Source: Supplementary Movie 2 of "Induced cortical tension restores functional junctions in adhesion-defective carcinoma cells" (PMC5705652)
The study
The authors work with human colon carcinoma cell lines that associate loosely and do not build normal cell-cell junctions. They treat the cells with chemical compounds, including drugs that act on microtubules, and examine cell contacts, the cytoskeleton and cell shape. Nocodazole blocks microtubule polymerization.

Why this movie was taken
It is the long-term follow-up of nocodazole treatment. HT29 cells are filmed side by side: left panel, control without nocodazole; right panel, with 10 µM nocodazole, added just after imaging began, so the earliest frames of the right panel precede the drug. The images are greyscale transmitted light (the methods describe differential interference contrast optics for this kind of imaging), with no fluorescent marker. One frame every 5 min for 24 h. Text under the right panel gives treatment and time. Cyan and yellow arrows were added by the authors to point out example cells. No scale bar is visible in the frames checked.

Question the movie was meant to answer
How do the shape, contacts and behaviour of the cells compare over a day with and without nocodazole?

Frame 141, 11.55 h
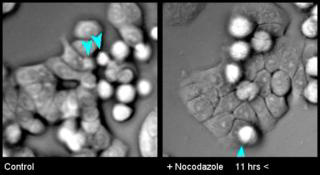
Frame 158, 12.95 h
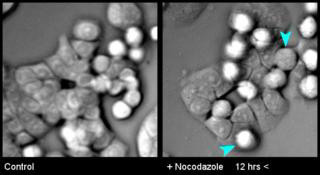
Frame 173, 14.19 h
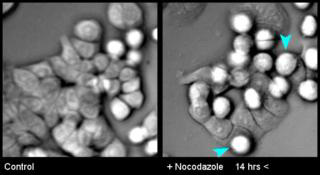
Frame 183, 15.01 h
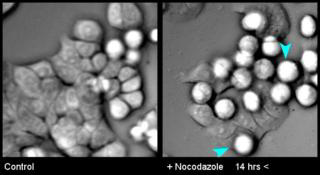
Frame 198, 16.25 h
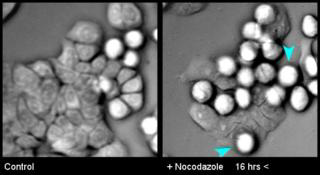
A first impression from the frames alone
Stalled spheres acquire sharp, straight lines across them, some lasting for hours. Seen: the upper-lobe cell has been round for less than an hour when a straight dark line crosses it at 11.55 h. A line is still there at 12.29, 14.19, 14.35 and 15.01 h, by then shifted toward one end. Other spheres show comparable lines: the dim interior one at 15.75-17.81 h, one left of centre at 18.14-19.13 h, and the upper arrowed sphere with paired lines at 18.47-19.46 h. The lines differ in orientation, which argues against a simple shear or edge artefact of the optics. My notes treated only the later lines and missed this early, long-lived one. Known: cleavage furrows are normally positioned by spindle microtubules, which should be absent. Inference: these may be ingressed or folded cortex, stable furrow-like structures without a spindle, or flat contacts between two cells stacked as one apparent sphere. Each reading would change how many stalled cells there are and whether they are really quiet.

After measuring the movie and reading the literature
Lines across arrested cells are probably outside them
Straight dark lines really do cross a few round, drug-stalled cancer cells, but in two of the five cells seen with lines the line behaves as if it were not part of the cell (one cell slides past its line, the other's line runs on beyond the cell), so strands or edges of neighbours are likelier than attempts to divide, although no label was used to test that.

The test that would settle this, a membrane-labelled z-stack, is not available. What follows concerns how the lines behave, not what they are made of.

Nocodazole removes the spindle, so HT29 cells entering mitosis round up and stall. The first reader saw straight dark lines across some stalled spheres and proposed furrows, folds or contacts between cells.

The lines are real. Five spheres in one colony carry them, three clearly and two by eye only. A straight-ridge filter scores 9 of 456 nocodazole sphere views and 0 of 300 control views. These are repeated views of a few cells, and control cells stay round for less time. The early line, on the upper-lobe sphere, starts at about 11.4 h, is absent from 13.3 to 13.6 h and is lost at about 15.5 h, so it is not one continuous structure.

In two of the five, the line does not behave as part of the cell. In the upper-lobe sphere at frames 172-188 the cell moves about 10.5 px and the line about 2. The slope of line on cell is 0.23, whereas the same code recovers 1.00 when that image is shifted with its line attached. In the left sphere a strand abuts the cell before any clear line; the line then lines up with it, runs on outside the outline and turns by about 36 degrees during a rearrangement.

The best explanation for these two is a strand or margin of neighbouring cells crossing the sphere, at about 60%. That the sheet's tension keeps it straight is inferred. Several measurements count against it. The upper-lobe line does not extend convincingly past the outline, and the outline is stepped there. Earlier, at frames 142-161, that line itself moves by 3-4 px. One other sphere moved 7 px, nearly as far as the upper-lobe cell. A cell squeezing through a fixed rim, a fold on a rolling cell and a migrating furrow all remain possible for that sphere.

The dim interior sphere is separate. Two bodies part along its line at frames 218-219, and the test of whether its line travels with the cell failed. The two by-eye spheres were not measured.

The paper says only that cells round and fail to proceed; its enlarged stills do not mark lines. Four other movies are too short to test it. The nearest known work is mitotic entosis, including in nocodazole; what is left as new is an image feature in two cells. The practical point is modest: these lines should not be counted as attempted cytokinesis without a membrane label.

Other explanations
1. Cell squeezing through a fixed rim or gap (junctional belt, or entosis-like entry), about 15% for A. For: 11/5 to 2.5/14 px at constant total length, stepped outline. Against: no engulfing outline or vacuole seen. The kymograph cannot separate it from sliding under a strand.
2. Cleavage furrow without a spindle, about 7% for A. For: notch, straightness; ectopic furrows are known after Cdk inhibition in nocodazole. Against: not fixed to the cell, vanishes and returns, no two daughters. A furrow migrating across the cell is not strictly excluded.
3. Surface fold on a rolling cell, about 10% for A; also the likeliest account of its first notch (frames 133-139). Against: the line stays near-straight and reaches both sides while the cell passes; does not explain C.
4. Contact between two apposed or stacked cells: about 35% for B, where two bodies part along the line; about 5% for A and C.
5. Optical, codec or camera line, about 2%: several orientations, rotation in C, tens of frames, no duplicated frames.

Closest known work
Nearest: PMC5505699 (opened, passages). Prometaphase-arrested cells, including with nocodazole, penetrate adherent neighbours (mitotic entosis), with partial cell-in-cell structures and DIC movies of HCT116. Same: arrested rounded epithelial or colon cells moving into or past neighbours. What is left as new here: only the image feature, a line that does not travel with the arrested cell, in 2 HT29 spheres; not a mechanism.
PMC4696517 (opened, passages): rounded MDCK cells escape lateral confinement; rounding force not altered by nocodazole. Differs: micropillars.
PMC2680334 (opened, passages): Cdk inhibition of nocodazole-arrested HeLa gives ectopic furrows. Differs: no Cdk inhibitor here.
PMC6224566 (opened, passages): spindle-free junctional pseudo-cytokinetic ring in vSrc cells extruding in zebrafish; resembles rival 1. Differs: in vivo, labelled ring.
PMC7614879 (abstract in search only): retraction fibres in mitotic rounding.

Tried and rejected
B's line position against its outline: failed, the minimum jumped to the sphere edge (correlation 0.05 is meaningless); no claim made. Real control interfaces: lines between control cells were traced over 90-100 frames but those cells hardly moved, so they do not test co-movement; the synthetic shift of A does. Stage drift: whole-panel correlation is dominated by moving cells (+3.8 px from 172 to 188), so single spheres were used; one (7.1 px) moved nearly as far as A. Tracking A after 192 discarded: another sphere merges with it. Fits of C before frame 215 give no reliable line. Literature searches found no report of such lines; titles and abstracts only.

